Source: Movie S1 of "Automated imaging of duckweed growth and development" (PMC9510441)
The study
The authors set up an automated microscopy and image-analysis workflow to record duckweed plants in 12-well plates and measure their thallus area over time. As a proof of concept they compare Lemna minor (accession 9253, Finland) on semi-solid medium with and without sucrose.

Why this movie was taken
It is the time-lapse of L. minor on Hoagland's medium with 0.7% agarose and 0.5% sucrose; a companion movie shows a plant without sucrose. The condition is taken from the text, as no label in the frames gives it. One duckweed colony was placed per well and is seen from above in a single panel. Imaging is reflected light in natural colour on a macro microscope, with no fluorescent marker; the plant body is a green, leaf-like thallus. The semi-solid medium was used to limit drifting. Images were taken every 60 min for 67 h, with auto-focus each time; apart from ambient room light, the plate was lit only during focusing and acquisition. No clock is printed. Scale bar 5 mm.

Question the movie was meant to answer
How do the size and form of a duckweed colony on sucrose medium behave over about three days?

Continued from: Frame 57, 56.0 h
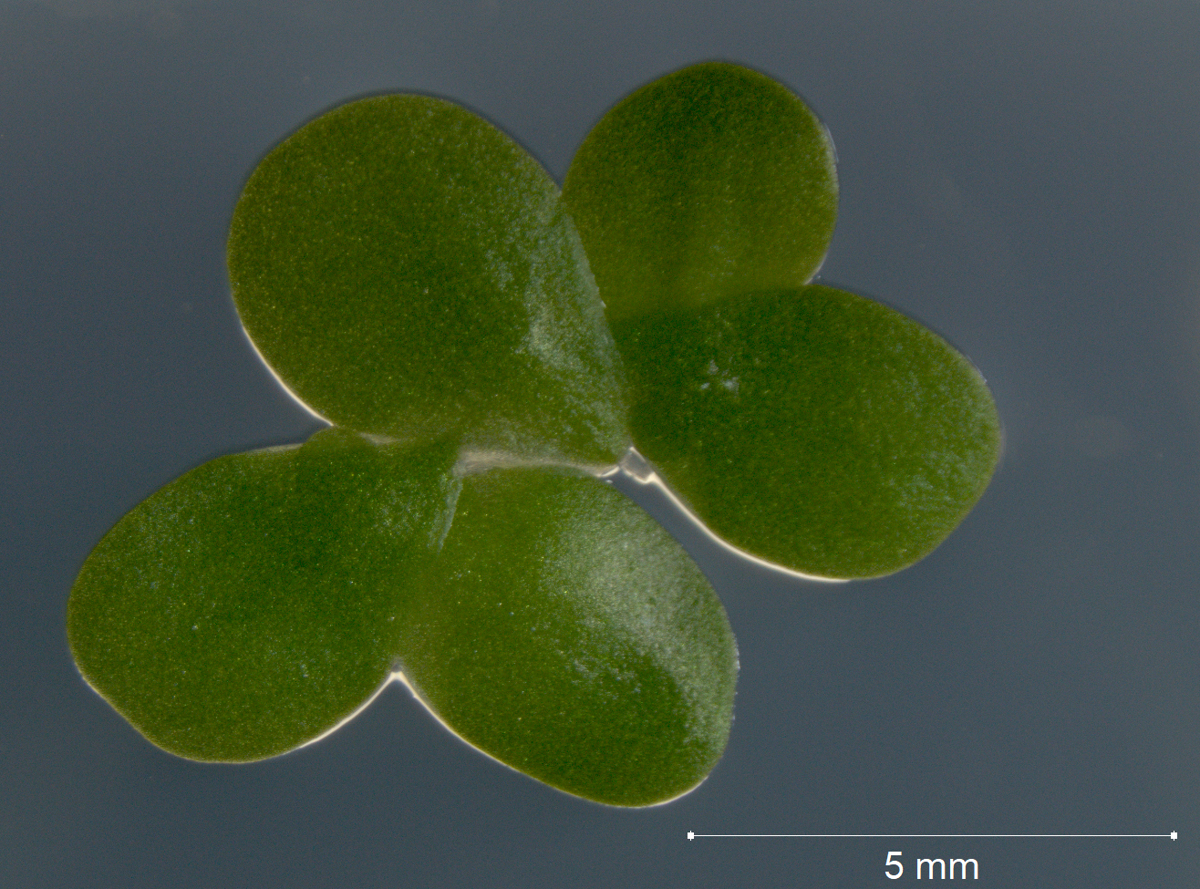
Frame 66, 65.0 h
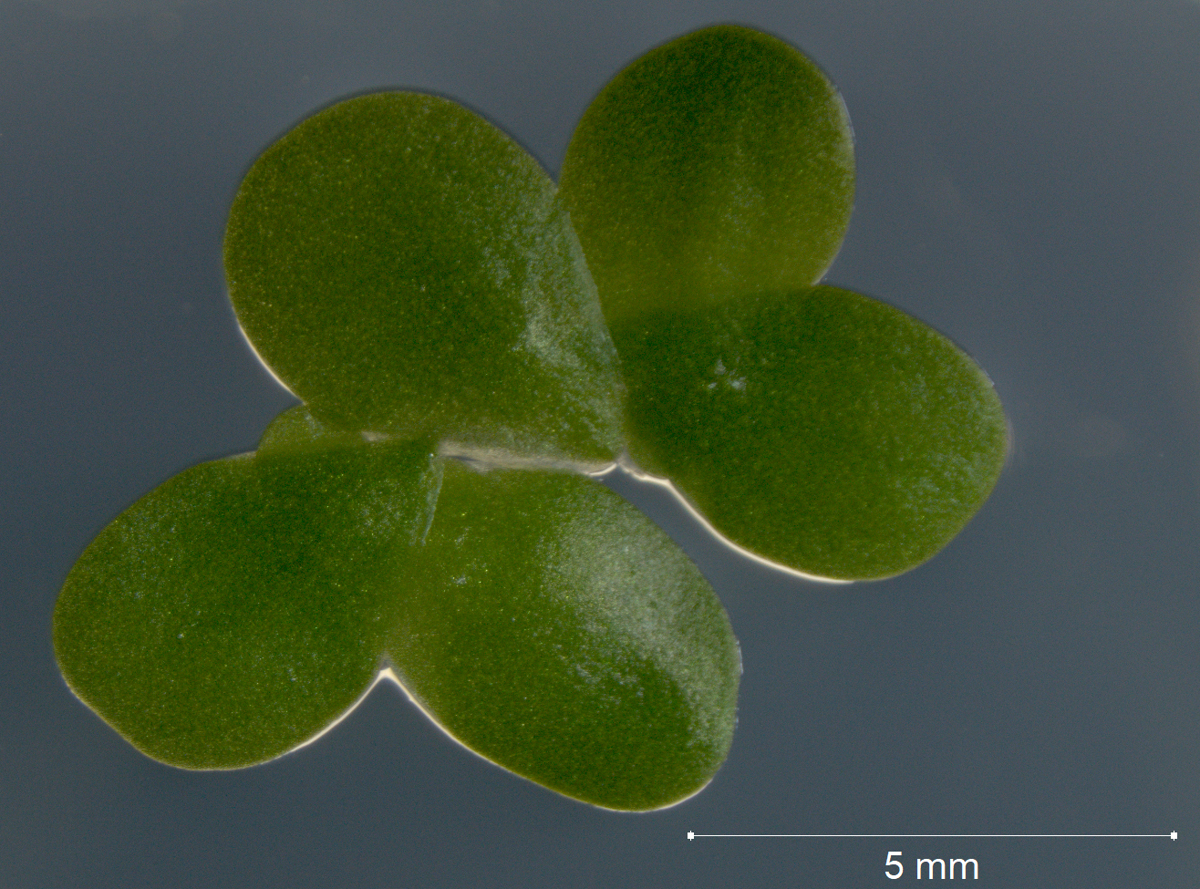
Both lateral fronds are now releasing a second daughter. In the small frond's parent, the new lobe widens at its exposed base from about 0.6 to 1.1 mm and rises to about 0.5 mm. Its notch travels about 0.5 mm along the parent's margin while the parent shifts only about 0.15 mm, so uncovering alone cannot explain it. The exposed lobe is now paler than its parent, and the tissue darkens where the parent's margin crosses it, as expected for a thin bud still rooted in a pouch.

A second such bud appears on the opposite lateral frond, on the side away from its older daughter. From about 60 h a notch forms in that frond's smooth basal margin beside the stub, and by 65 h a low, paler lobe about 0.5 mm long covers most of the stub. This fits alternate use of the two pouches, as reported in L. aequinoctialis (PMC8542802).

The older daughter rises from about 2.3 to 2.6 mm above its notch and widens from 2.8 to 2.9 mm, so its expansion is slowing, with the remaining stretch near its base. The small frond's tip has nearly stopped; its extra 0.1 mm of exposed width comes from its parent moving away. All fronds remain green and together, so growth continues to pass to younger generations; sucrose's contribution remains unresolved here.

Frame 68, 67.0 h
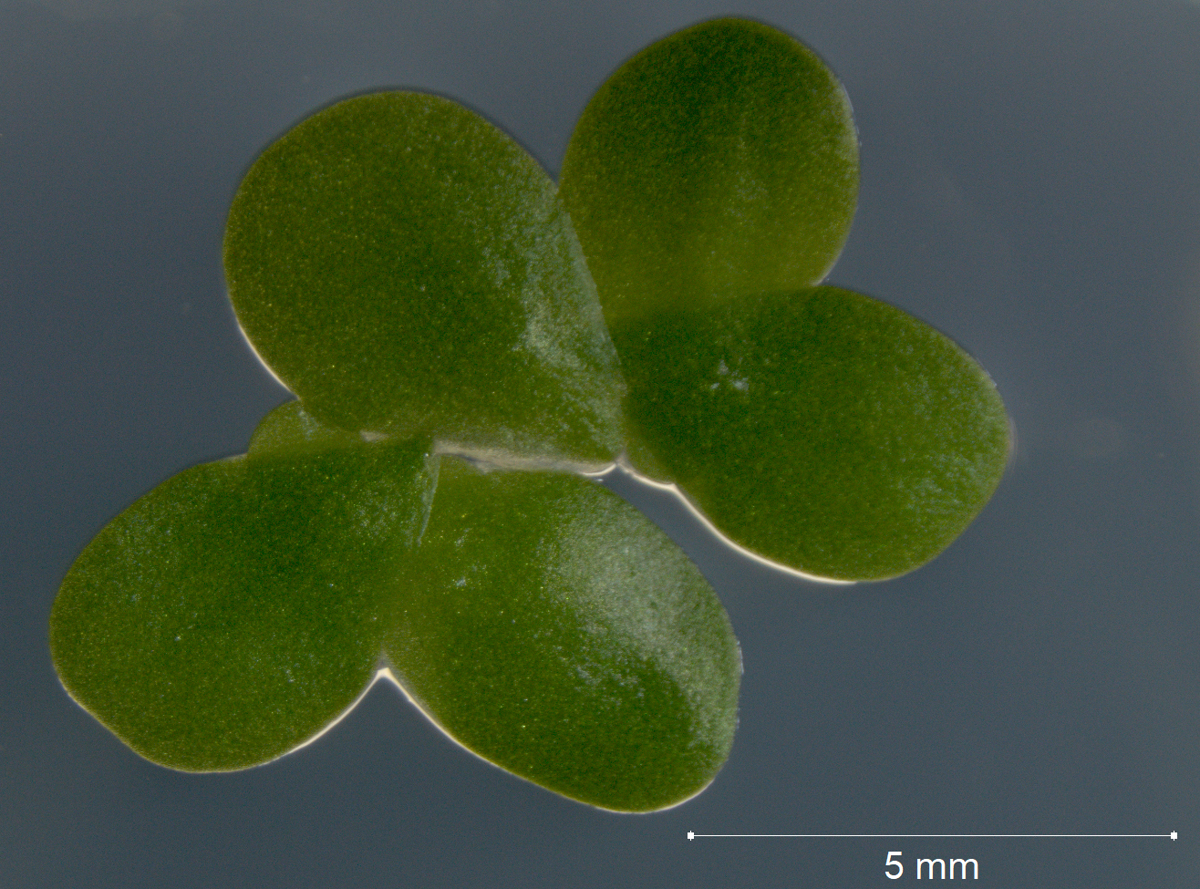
The colony ends the recording still growing, with expansion concentrated in its older daughter and the two newer buds. The older daughter's tip advances about 0.08 mm in two hours while its notch with the parent stays nearly put, close to its recent pace, so cells near its base are probably still enlarging. The bud on the small frond's parent moves its notch about 0.1 mm along the margin; the parent itself shifts by 0.04 to 0.08 mm, so some of that is displacement. The bud on the opposite lateral frond also moves its notch about 0.1 mm along the margin beside the stub, with little parent movement, and the pale lobe is now distinct. The mother and small frond are almost unchanged.

Over 67 h, the colony has enlarged mainly by expanding young fronds and releasing buds, while older fronds were moved apart with almost no growth of their own. The small frond slowed as its parent's second bud emerged, fitting a relay of growth between successive daughters. No frond separates or visibly yellows, and no growth arrest appears across the colony. Sucrose probably helped sustain this, but showing its effect requires comparison with plants grown without it.

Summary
This *Lemna minor* colony grows by budding. Fronds release clonal daughters from basal pouches, and young fronds then enlarge, probably mainly by turgor-driven cell expansion, while older fronds barely grow: marks on them change spacing by only about 1–2% in 67 h. At 0 h there were three large fronds, one small frond and a slight lobe at the base of a lateral frond. The small frond, very probably a daughter of the other lateral frond, slid out of its pouch; its exposed width rose from about 1.8 to 3.1 mm by 38 h, then more slowly to roughly 3.7 mm. The lobe rose steadily and was recognisable as a daughter by 11 h. Its broadest part had cleared the pouch by about 38–47 h, and by 67 h it stood about 2.7 mm above its notch. Each lateral frond then began a second daughter on its other side: the small frond's parent at about 51 h, the opposite one at about 60 h. Older fronds shifted and pivoted apart, probably wedged by their growing relatives and held by stipes. No frond separated or visibly yellowed, and growth continued to the end.

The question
On sucrose medium the colony enlarged gradually, without a burst or arrest. Its visible area rose from about 32 to 49 mm², a gain of about 53%, and its overall span from about 8.7 by 6.6 mm to 9.9 by 8.2 mm. Its form changed from a compact cluster of four obvious fronds to a more open one with an almost full-size daughter and two new buds. The 0, 11 and 38 h frames show the small frond and first daughter expanding; 56 and 67 h show the later buds and the widened seam beside the mother.

The movie answers the question clearly for form and for the direction of size change, but only partly for true growth. Overlapping fronds hide tissue, so visible area also rises as they spread. The companion colony without sucrose gained only about 11% in visible area over the same time, which agrees with a benefit from sucrose, but it began with fewer fronds at a different stage. One plant per condition cannot prove the effect.

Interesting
First, growth appears to stop from tip to base. In both young fronds the outer tissue keeps its size early and is carried outward, while tissue just outside the pouch still stretches by 10–40% in nine hours before it too stops. The first daughter's exposed base is also paler from about 38 h. The stretching pattern is clear; that greening follows the same wave is fairly likely, although thickness could contribute. In other work photosynthetic maturity also spreads from the distal end toward the base (PMC13486108). Cell-size and chlorophyll fluorescence measurements along the frond would test the link.

Second, the small frond slowed from about 47 h, as its parent's second bud came into view at 49–51 h. This could reflect competition for carbon between siblings, or simply independent maturation. The timing is moderately sure, a causal link unsure. Removing the second bud early, or tracing labelled sugar through stipes, would test it.

Third, both lateral fronds released their second daughter on the side opposite the first, about nine hours apart, and the frond with the more advanced first daughter went first. This fits staggered use of two pouches, as described in *L. aequinoctialis* (PMC8542802). I am fairly sure both lobes are buds; the later one is still small. Longer recording or dissection would confirm it.

